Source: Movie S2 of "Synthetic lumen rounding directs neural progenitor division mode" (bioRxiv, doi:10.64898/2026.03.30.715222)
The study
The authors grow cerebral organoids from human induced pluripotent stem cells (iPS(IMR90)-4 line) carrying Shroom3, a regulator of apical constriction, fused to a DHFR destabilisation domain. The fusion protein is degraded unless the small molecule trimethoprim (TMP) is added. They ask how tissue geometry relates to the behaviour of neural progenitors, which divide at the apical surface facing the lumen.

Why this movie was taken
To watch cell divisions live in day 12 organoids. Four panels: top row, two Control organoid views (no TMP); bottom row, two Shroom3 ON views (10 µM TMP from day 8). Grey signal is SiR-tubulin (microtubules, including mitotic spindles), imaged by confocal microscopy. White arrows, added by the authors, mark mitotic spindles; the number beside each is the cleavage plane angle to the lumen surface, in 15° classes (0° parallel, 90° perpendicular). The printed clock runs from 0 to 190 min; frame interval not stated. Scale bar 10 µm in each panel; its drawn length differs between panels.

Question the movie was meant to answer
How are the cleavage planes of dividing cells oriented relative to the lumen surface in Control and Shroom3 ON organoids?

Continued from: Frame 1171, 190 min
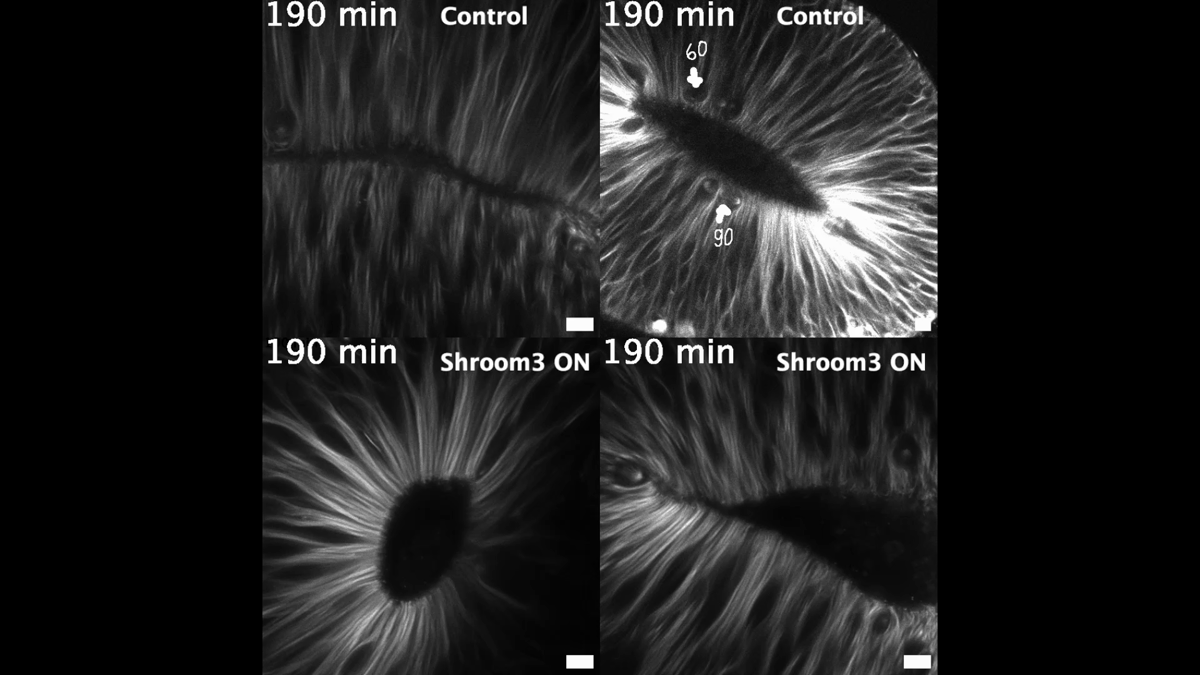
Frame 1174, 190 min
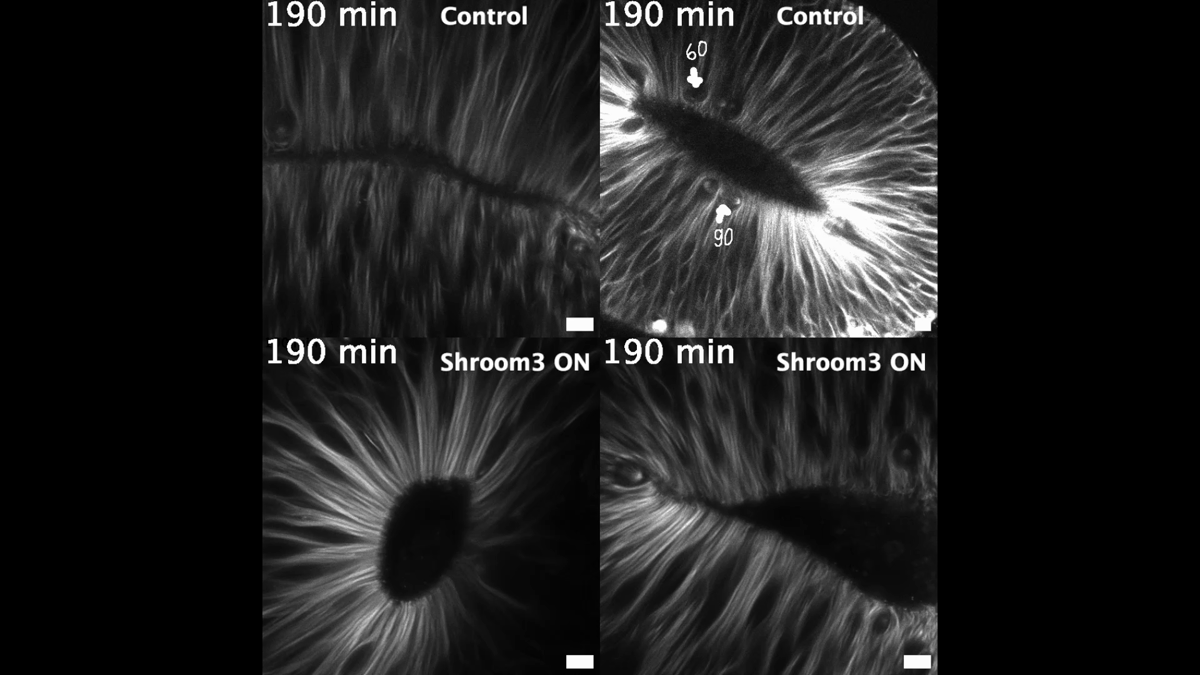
The progenitors show no new behaviour here: the clock stays at 190 min and every cell, spindle and fibre is unchanged, so this is the last time point held rather than tissue at rest. The movie therefore ends with divisions unfinished. The Control cell classed 60° is still rounded at the lumen, the one classed 90° is caught with its poles parted but no daughters resolved, and the tubulin-rich cell at the narrow end of the Shroom3 ON lumen is still unclassed, so the outcome of these divisions remains unseen.

The tally stands: most classed Control divisions are steep, while most Shroom3 ON divisions are shallow or intermediate, with overlap. This fits a link between Shroom3 stabilisation and spindle tilt, but the movie cannot separate an effect of tissue geometry from a more direct effect of Shroom3 on the apical cortex or microtubules.

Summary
Neural progenitors span the organoid wall and divide beside the lumen, where each rounds up and replaces its long microtubule bundles with a spindle. Spindle tilt at anaphase predicts whether both daughters stay at the surface or one is placed basally.

Control progenitors turned over repeatedly. Early 60° and 90° cells were gone by 20 min. Two neighbours separated their centrosomes at 50 min on a steep axis, rotated their spindles along the lumen by 70 min, were classed 75° from 80 min, and reached anaphase together at 100 min. A third cell, classed 30° from 110 min, stretched obliquely and probably divided by 140 min. Along the other lumen, many cells rounded up after 110 min, giving 90°, 60° and 90° classes by 190 min.

With Shroom3 stabilised, divisions were visibly stacked. One 0° cell entered anaphase at 20 min and left an apical and a basal profile joined by a midbody-like streak by 40 min; the other 0° cell followed at 60–70 min. The first 15° spindle turned about 45° toward the radial axis just before anaphase at 40 min, and the second 15° cell divided radially at 100–110 min. A 45° cell divided obliquely at 80–90 min and another 45° class followed, with none after 120 min. The tissue stayed polarised in both conditions.

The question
The movie answers this partly. Control planes are mostly steep: about 11 of 13 classed cells are 60–90°, with exceptions at 45° and 30°. Human organoid progenitors imaged elsewhere also divide obliquely only rarely (PMC5110243). Shroom3 ON planes are mostly shallow or intermediate: 0°, 0°, 15°, 15°, 45° and 45°, with one at 60°. The clearest evidence is anaphase itself: along the lumen in the Control pair at 100 min, and away from it in the Shroom3 ON 0° cells at 20 and 60 min and 15° cells at 40 and 100 min. The Control 30° cell shows the overlap. A printed class can differ from the spindle's angle at that moment; in the first 15° cell it matches the anaphase axis, so constant labels do not show constant orientation. The cells are the authors' choices in two views per condition, imaged in single planes every 10 min. The movie cannot separate tissue geometry from direct Shroom3 action on the cortex or microtubules.

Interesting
1. Spindles rotate late and in opposite senses: the Control pair turned from steep to lumen-parallel within 20 min, whereas one Shroom3 ON spindle turned from near the lumen edge to radial just before anaphase. Stabilised Shroom3 may weaken the lateral cortical pull that keeps spindles planar. Confidence is moderate for the rotations, low for the cause, as this is three cells. Image spindles every minute with LGN or NuMA reporters.

2. Some cells stay mitotic for very long in both conditions: a Control cell for about 90 min and another for at least 70 min, and a Shroom3 ON cell about a cell's width from the lumen for 80 min, with a basal tubulin crescent like the early 0° spindle. SiR-tubulin may delay them, since taxane-based tubulin probes can be toxic in prolonged use (PMC12701065); the Shroom3 ON cell could also be a non-apical or dying cell. Where entry and anaphase are both visible, Control took about 30–50 min and Shroom3 ON about 50–60 min, too few to call a difference. Confidence is low. Time mitosis with labelled histone at several dye doses, and stain for phospho-histone H3, TBR2 and cleaved caspase.

3. Two neighbouring Control cells separated centrosomes, rotated, and reached anaphase in the same 10 min steps. They may be sisters sharing cell-cycle timing, or respond to a common local cue. Confidence is moderate for the timing, low for the cause. Use sparse lineage labelling and compare neighbours with random pairs.

